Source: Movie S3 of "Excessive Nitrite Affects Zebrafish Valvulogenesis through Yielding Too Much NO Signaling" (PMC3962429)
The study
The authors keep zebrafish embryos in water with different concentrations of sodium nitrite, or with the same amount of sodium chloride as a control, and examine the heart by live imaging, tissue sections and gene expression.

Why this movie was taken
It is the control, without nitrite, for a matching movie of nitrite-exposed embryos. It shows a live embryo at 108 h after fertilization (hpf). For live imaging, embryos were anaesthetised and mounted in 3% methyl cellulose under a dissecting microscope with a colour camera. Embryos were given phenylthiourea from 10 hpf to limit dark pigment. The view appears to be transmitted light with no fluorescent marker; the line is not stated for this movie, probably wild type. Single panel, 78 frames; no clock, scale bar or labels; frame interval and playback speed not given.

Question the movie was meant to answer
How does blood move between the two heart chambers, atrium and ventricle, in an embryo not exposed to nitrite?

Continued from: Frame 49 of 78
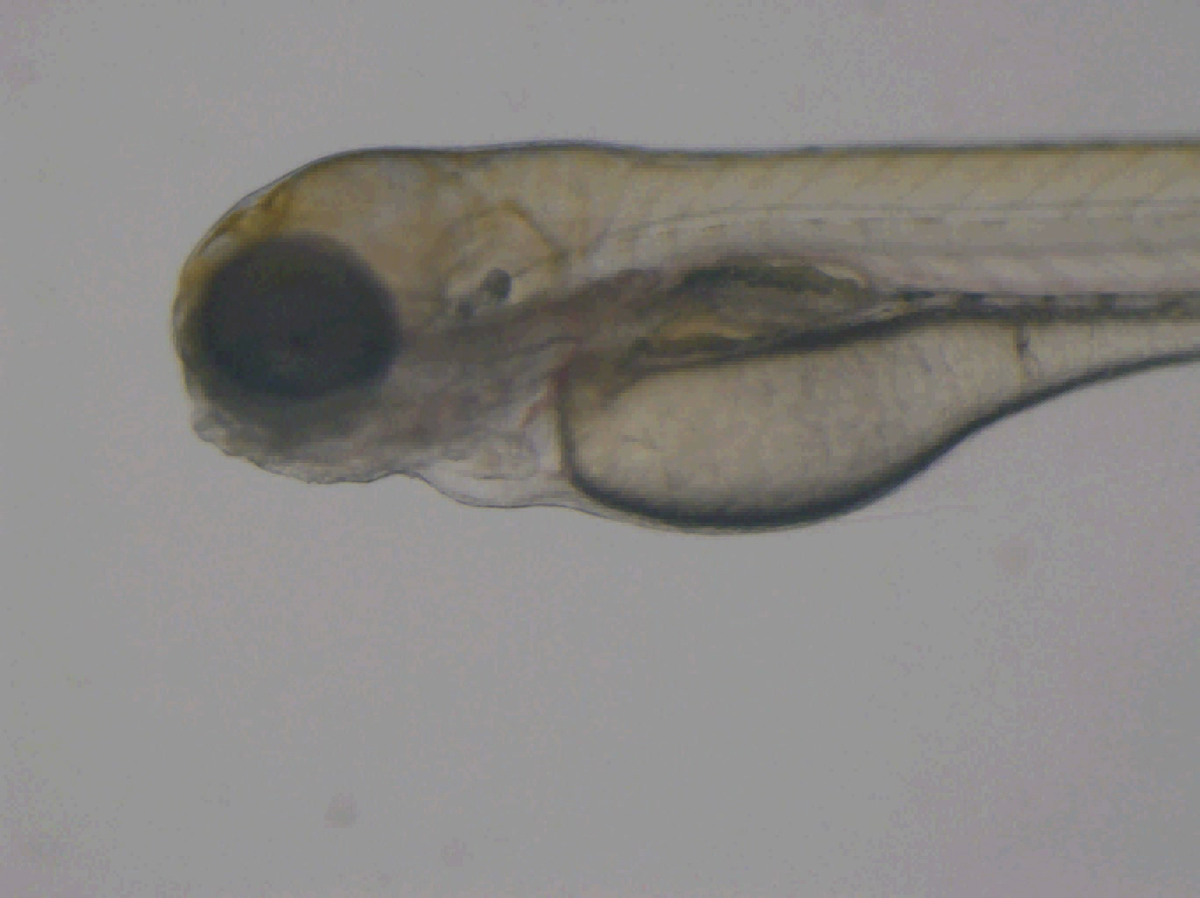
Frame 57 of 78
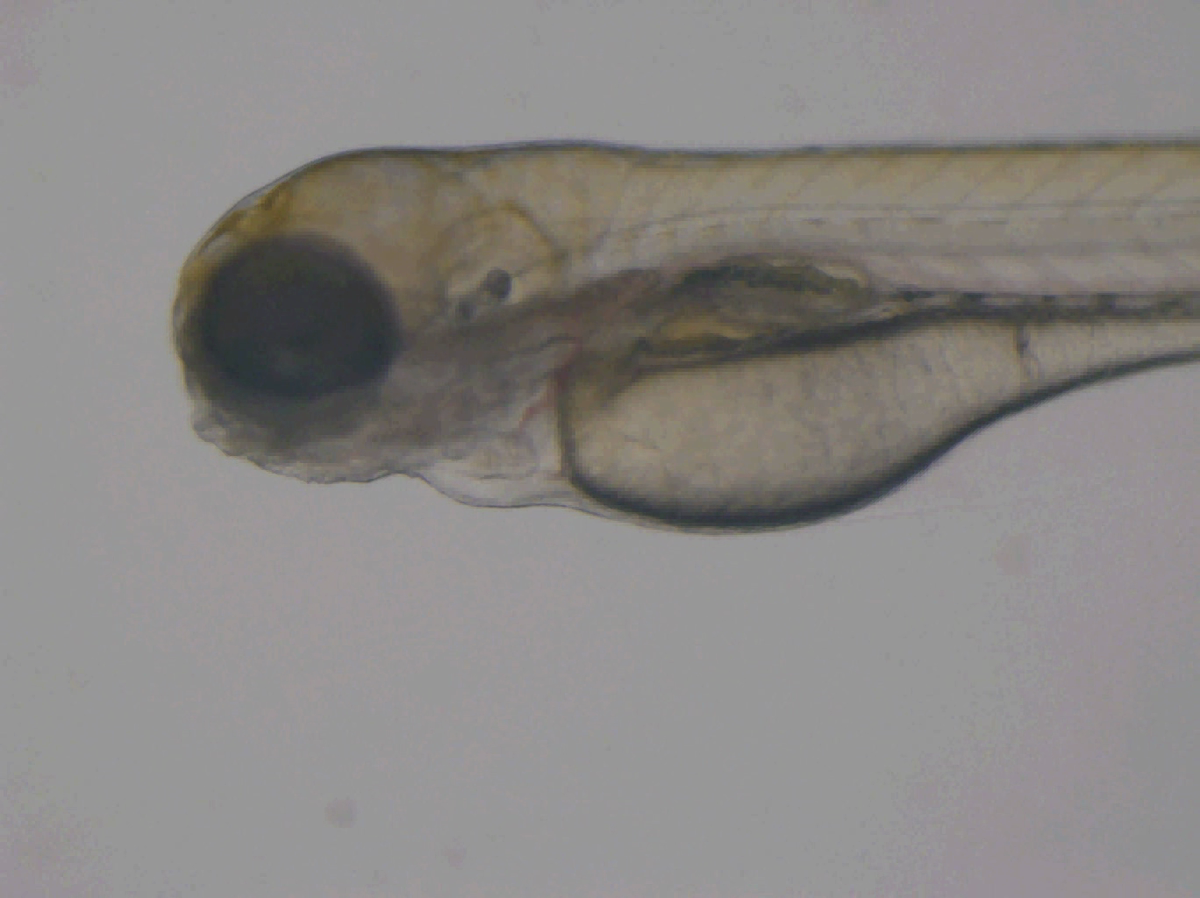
The heart completes another apparent cycle with the same atrium-to-ventricle order, and its pumping state has not visibly changed. The inflow column gives way to a compact patch, probably atrial blood beside the AV canal. Haemoglobin then spreads as a diffuse blush through the ventricle and, one frame later, becomes a denser pool. That may be late filling, or the myocardium starting to squeeze red cells together; the ventricular wall is too indistinct to tell which. Within two more frames the chamber is pale, consistent with ejection.

The venous column now reaches at least as far toward the heart as it did eight frames earlier and looks more continuous, so atrial filling is about one frame further on, as a cycle of about seven frames predicts. It starts to regrow from the yolk side while the last of the ventricular pool is still fading (frame 55), with a pale gap between the two, and no compact patch returns at the canal. Again, this argues against gross regurgitation. Small leaks and beats hidden by coarse sampling remain possible.

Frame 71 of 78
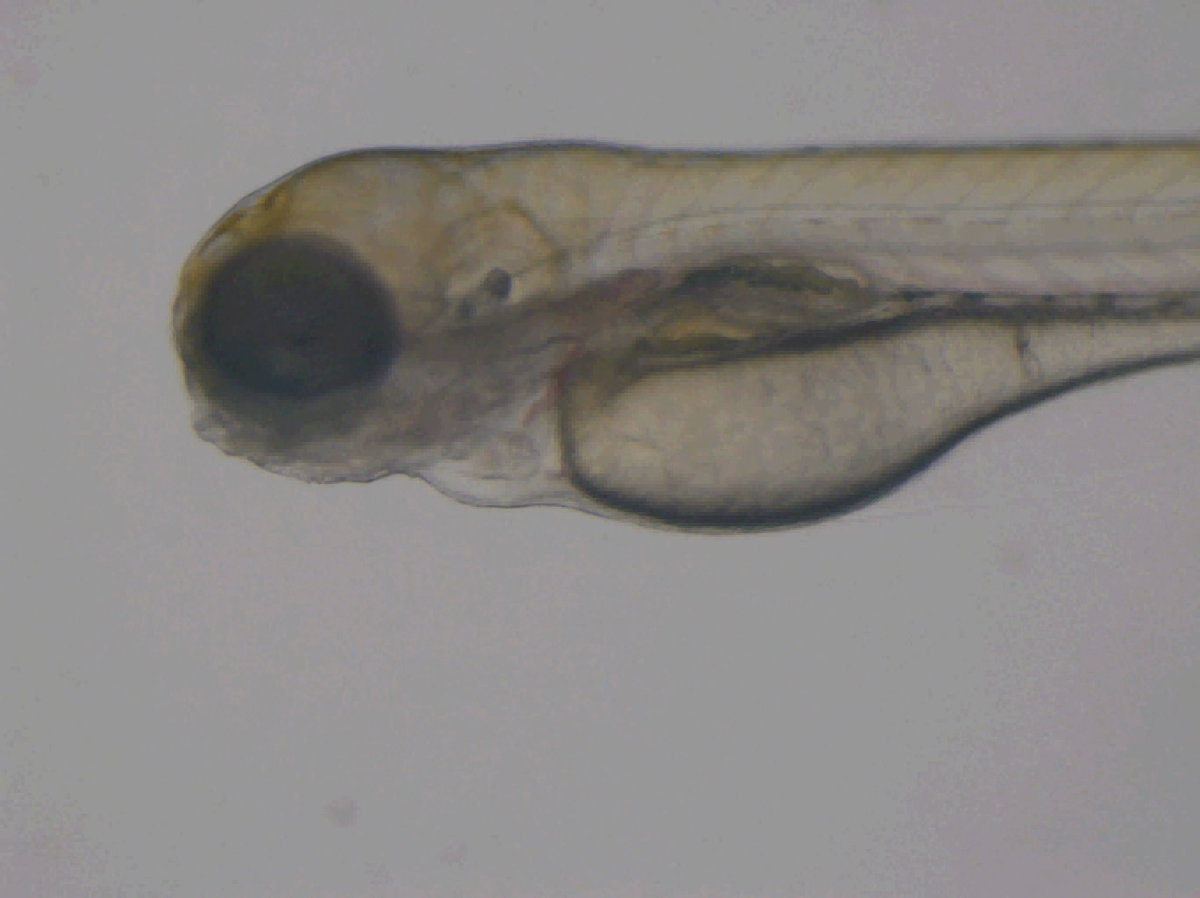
The ventricle is empty again while the atrium probably refills, and pumping looks unchanged after about two apparent beats. The inflow column stops slightly short of where it reached at frame 57. One image is repeated in this interval (frames 62 and 63), so only 13 distinct frames separate the two views, which fits a steady cycle of about seven frames sampled a little earlier in its phase.

The latest beat shows more about ejection. Atrial blood gathers in the compact patch for one frame, then fills the ventricle broadly. The pool next condenses toward the jaw-facing side and thins there, leaving the part nearest the yolk pale. Red cells therefore seem to be squeezed away from the AV canal, probably toward the outflow tract, which is stronger evidence for forward ejection than fading alone. The last remnant could already lie in the elastic outflow chamber, the bulbus arteriosus, whose boundary is not visible.

The inflow column is again visible while the last ventricular pool fades, so atrial filling overlaps late ejection. A pale gap separates the two, again arguing against gross regurgitation, though a small leak could be missed.

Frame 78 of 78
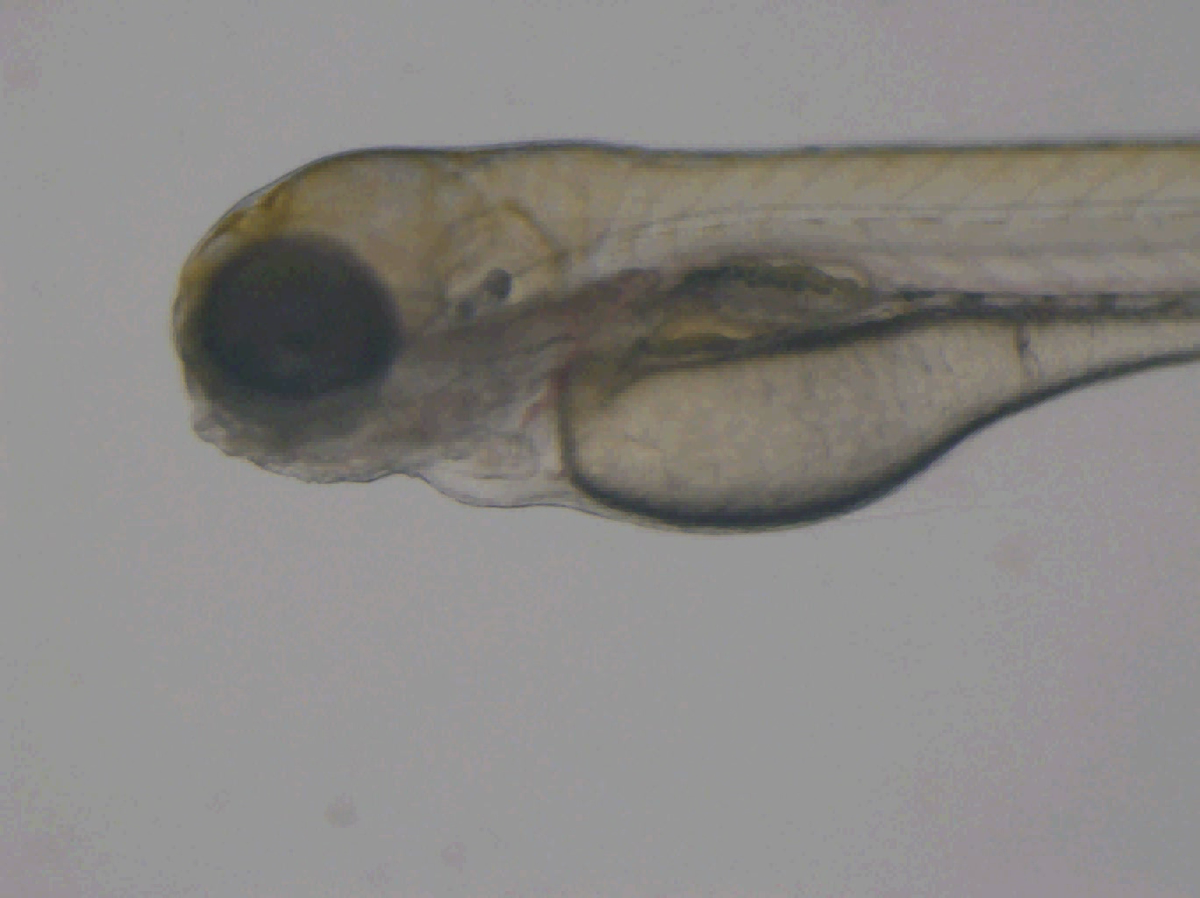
The heart completes one more apparent beat and ends with the ventricle again nearly empty and the atrium probably refilling. The venous column advances from the yolk and its haemoglobin signal deepens. For one frame (frame 74) the blood gathers in the compact patch, probably in the contracting atrium beside the AV canal, and by the next frame a broad haemoglobin-rich pool occupies the ventricle. That abrupt switch again fits atrial contraction driving blood through the AV canal. The pool then condenses toward the jaw and fades over two frames, repeating the evidence for forward ejection.

The inflow column re-forms while the fading pool remains, supporting overlap between atrial filling and late ventricular ejection. It now reaches about as far as seven frames earlier, consistent with a steady rhythm.

Across the movie, this control heart moves blood from atrium to ventricle without visible return, so the AV canal probably closes effectively. The leaflets, small leaks and true heart rate remain unresolved. In the nitrite-exposed sibling, ventricular blood reappearing on the atrial side as the ventricle empties would indicate regurgitation.

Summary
This control heart works as two pumps in series. Venous blood from the front of the yolk enters the atrium, atrial contraction delivers it across the AV canal, and the ventricle ejects it toward the jaw. Haemoglobin shows the sequence: an inflow column (frame 6), a compact patch probably beside the canal (frames 1 and 8), a ventricular pool (frames 2 and 9), then a pale ventricle (frame 4). The compact patch appears before all 11 ventricular pools, near frames 1, 8, 15, 22, 29, 37, 44, 52, 60, 67 and 74.

Four images are repeated in the file (frames 16, 32, 48 and 63 copy the frame before). Without them, successive patches are 6 to 8 frames apart, with a mean of 6.9. Each pool stays dense for about two distinct frames before clearing, and inflow resumes during late ejection. The pale, refilling state returns at frames 19, 34, 49, 57, 71 and 78. Rhythm and emptying show no progressive change, and the pericardial cavity stays unswollen. Without a frame interval, the true heart rate is unknown.

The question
In this unexposed embryo, blood appears to move one way, from atrium to ventricle, once per apparent beat. The movie answers partly: the forward sequence is clear, but valve competence is inferred. Frames 1 to 4 show the transfer and emptying; frames 6 to 9 show the next atrial filling, gathering and transfer. In every beat, the haemoglobin signal at the canal-side patch stays low for the two frames after the pool peaks, when backflow should raise it. Late in each beat the pool condenses toward the jaw with a pale gap behind it, supporting forward ejection. Gross regurgitation is therefore unlikely, as expected at an age when wild-type hearts already have at least one well-developed AV leaflet (96 hpf; PMC2773122). Leaflets, the outflow tract and small leaks are unresolved.

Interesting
1. Atrial inflow resumes before the ventricle has fully cleared (for example frames 3, 55 and 77). Ventricular shortening may help draw blood into the relaxing atrium, or venous pressure alone may fill it. I am fairly confident of the overlap but unsure of its cause. The last jaw-side remnant could also lie in the bulbus arteriosus, in which case the ventricle empties earlier than it seems. High-speed imaging of labelled red cells and myocardium, with the ventricle selectively slowed, would test both.

2. In the matching nitrite movie the pericardium is greatly swollen, the ventricle's haemoglobin signal changes much less over the beat, and the cycle is about 8.8 distinct frames against 6.9 here. The nitrite heart may therefore beat more slowly and empty less completely, but only if both movies share a frame rate and the blood signal is comparable. Repeated images at the same frame numbers suggest a shared file conversion. Confidence is low with one embryo each; timed high-speed recordings of several siblings would test this.

3. The yolk remains large for 108 hpf, no clearly inflated swim bladder is visible, and the eye is dark despite phenylthiourea. Development may be slow, perhaps from treatment or rearing conditions, and pigment suppression incomplete. Confidence is low from one embryo. Staging siblings with and without phenylthiourea would test this.

